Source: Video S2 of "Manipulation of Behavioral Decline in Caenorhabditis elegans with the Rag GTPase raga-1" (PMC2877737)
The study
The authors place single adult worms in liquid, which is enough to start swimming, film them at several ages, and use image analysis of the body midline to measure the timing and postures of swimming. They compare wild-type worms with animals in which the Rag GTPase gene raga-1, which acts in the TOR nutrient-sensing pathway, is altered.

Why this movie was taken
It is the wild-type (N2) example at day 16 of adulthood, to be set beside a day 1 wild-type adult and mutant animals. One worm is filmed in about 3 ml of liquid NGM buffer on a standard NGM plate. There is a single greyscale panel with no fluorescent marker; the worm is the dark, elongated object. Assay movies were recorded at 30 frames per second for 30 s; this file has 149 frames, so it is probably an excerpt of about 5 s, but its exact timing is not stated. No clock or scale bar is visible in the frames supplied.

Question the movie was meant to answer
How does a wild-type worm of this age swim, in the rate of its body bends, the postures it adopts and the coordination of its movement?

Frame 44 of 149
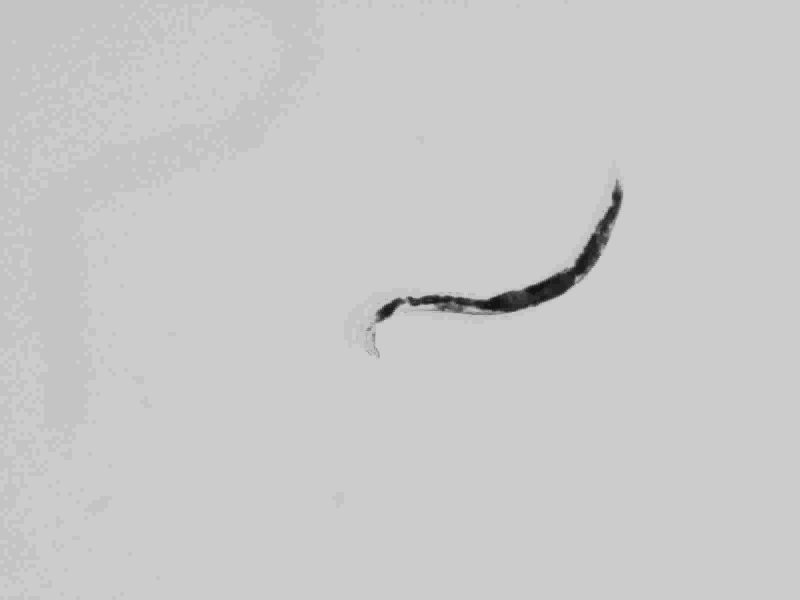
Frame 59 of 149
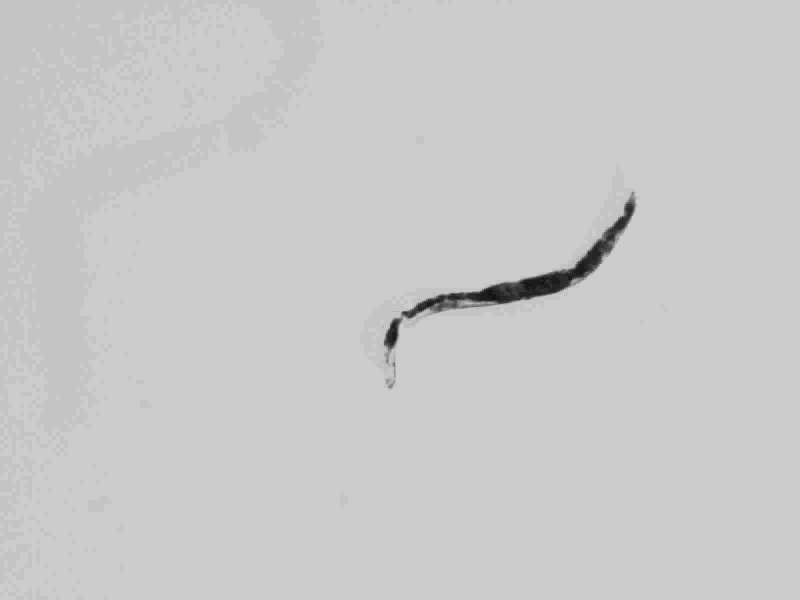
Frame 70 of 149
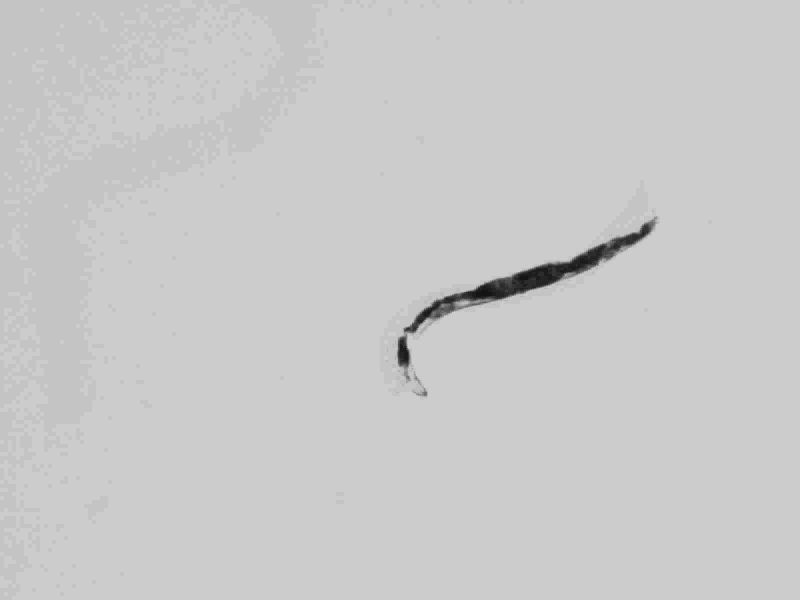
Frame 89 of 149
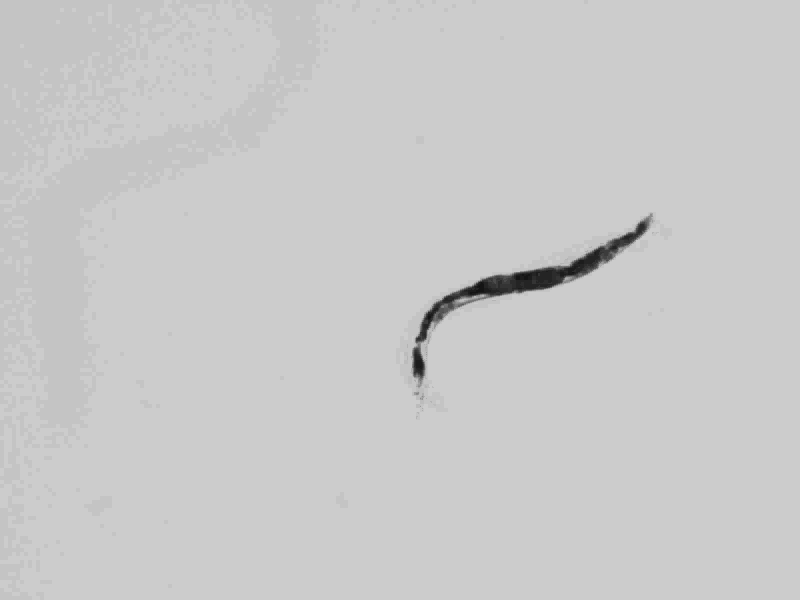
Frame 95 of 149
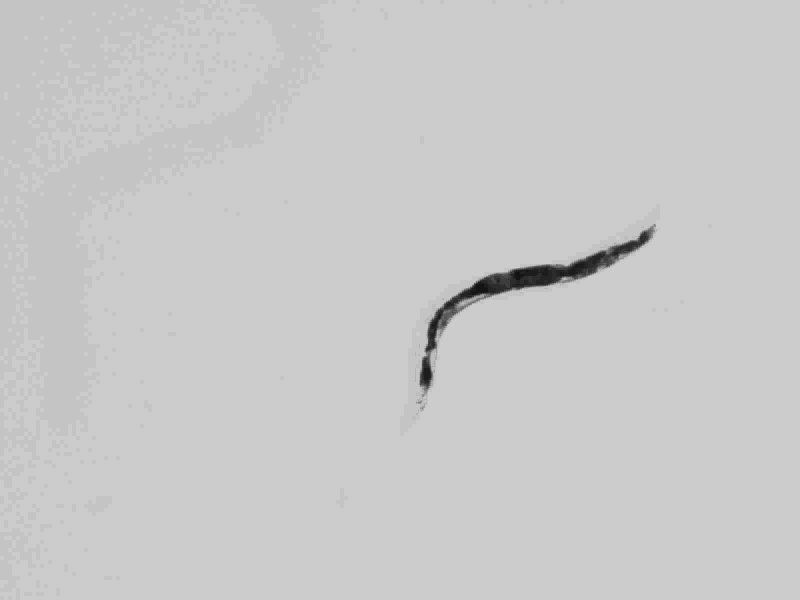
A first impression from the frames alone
Slow cycle looks like long holds between moderately slowed strokes, as in a stop-and-go oscillator. Seen: shape changes cluster. The C forms in frames 1-17, the head swings over in about 15 steps (16-31), the rear unbends by about 77, and a second C forms in 105-129. Between these, frames 34-44 show an almost frozen trunk, and the front stays on one side for about 80 frames. The J-to-C stroke repeats at similar speed and final shape about 110 frames later. By the notes' numbers at an assumed 30 fps, the head swing is about twice a typical young half-cycle, while the whole cycle is about six times longer than in the day 1 movie. Inference: most of the lost rate may come from failure to trigger or terminate a bend, with stroke speed less affected. That points to rhythm initiation, stretch-feedback threshold or slow relaxation more than to weak contraction alone. Mean bend rate would hide this difference.

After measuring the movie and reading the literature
Old worm's trunk holds its bend between strokes
In one 16-day-old worm, swimming is not simply a slowed copy of a young worm's: the middle and rear hold a bend for about a second while the front keeps slowly moving, but the strokes themselves are also several times slower than in a young worm.

A 16-day-old wild-type worm swims with a cycle of about 112 frames (3.7 s at an assumed 30 fps), against 17-19 frames on day 1. The first reader saw holds between strokes and proposed a stop-and-go oscillator whose strokes are largely spared.

Against that claim first: the strokes are not spared. Amplitude-corrected peak rates are about 3.3-fold lower in midbody, 4.7-fold in front and 2.3-fold in rear. One midbody sweep takes 20 frames and the opposite one 45, against 4-7 on day 1. Nor does the whole body stop. The neck bends steadily at 36 deg/s while the trunk is still, and its timing is within what a stretched control gives.

What remains is a trunk hold, seen in 1 of 1 day 16 wild-type movies: once complete and once begun. Midbody curvature barely changes over frames 22-47 and rear curvature over 17-60, with a second hold from about 130 to the end. About 42% of midbody and 51% of rear frames are slow, against 11-15% in three controls. Controls from four other worms, stretched to the same period with matched amplitude and noise, never reached these values at four filter widths, although the margin narrows with heavy smoothing. Compression is not the cause: at refreshed frames, trunk change falls from 30.3 to 2.8. The stroke repeats 112 frames later (midbody r = 0.998, one 37-frame overlap).

Both C-strokes fit an exponential approach to a plateau better than any cosine tried. A roughly constant muscle moment followed by late switching would do this, as in the relaxation oscillator proposed for worms at large. That cause is untested. Slow muscle, stiff or viscous tissue, altered proprioception and late neural switching cannot be separated by posture, and the steady neck ramp speaks against simple waiting.

The source paper already plots the pattern in Figure 1C over three cycles, and similarly in 2B, perhaps from the same worm. Its text stresses preserved waveform and measures cycle duration. Figure S4C, another day 16 wild-type series, looks more like a travelling wave, so the hold may be individual.

Verdict: a real waveform change in one animal, visible but not analysed in the source, and a new case of known non-sinusoidal bending. Whether it belongs to old age needs many old worms.

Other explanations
1. Weak or slow muscle, or stiff/viscous tissue: smaller rear bends (38.7 vs 73 deg), slower strokes and slow neck ramp fit; the authors name muscle and cuticle. It does not by itself explain a trunk that moves and then stops. Untested; 0.5 as a major contributor, not exclusive.
2. Uniformly stretched young waveform: rejected for mid and rear at every filter width tried; NOT rejected for the front. 0.05 for the trunk.
3. Codec freezing or duplicated frames: rejected. 0.03.
4. Plate contact or out-of-plane tilt: cannot be excluded from a midline. Counted left/right bends are about 2 per 30 s in day 16 N2 (Fig. S1), and the stroke repeats closely. 0.1.
5. Quiescence bouts in liquid: published bouts last minutes; these holds last about 1 s, with the front moving. 0.03.
6. One worm's individual gait, not a property of age: open, 0.45. Fig. S4C, another plotted day 16 N2 cycle series, shows oblique travelling bands and a two-sided front, unlike this movie.

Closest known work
Nearest: PMC2877737 (opened), the source; plots the pattern in Figure 1C, does not name or quantify a hold. Nearest mechanism: PMC8560089 (opened at passages; its figures not seen): freely moving worms bend non-sinusoidally in head and other body parts, modelled as threshold switching with exponential relaxation; tau 260 ms in about 120 mPa.s fluid. Not about ageing in the passages read. PMC4102393 CeleST (opened at passages): with age wave initiation rate falls, asymmetry rises, stretch rises modestly; no stroke/dwell measure in those passages. PMC2834598 (opened at passages): minutes-long quiescence. PMC7478975 and PMC4656132: search abstracts only. Left as new: the measured split in one old worm between a trunk hold, a moving front and slowed strokes.

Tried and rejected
Raw pixel difference: contaminated by refresh spikes and field shifts at frames 95-98 and 103-105. Raw whole-body angle speed: dominated by jitter. Principal-component speed: CV 0.51 vs 0.12-0.36 in controls, but mixes regions. A straight line as the rival to the exponential was too weak, so a cosine was added. Late fraction of control half-cycles after peak rate was 0.5-0.85, mostly above the 0.5 of a pure sinusoid, so controls also decelerate late; the difference is of degree. Front-most joint: slow fraction 0.36 vs 0.14-0.28 in controls, a weak contrast. Raga-1(GF) midlines failed in curled frames; frames 45-151 only. The pale pharynx is only partly tracked, and head = pale end is judged by eye. Stroke fractions for the rear were unusable (double peak).

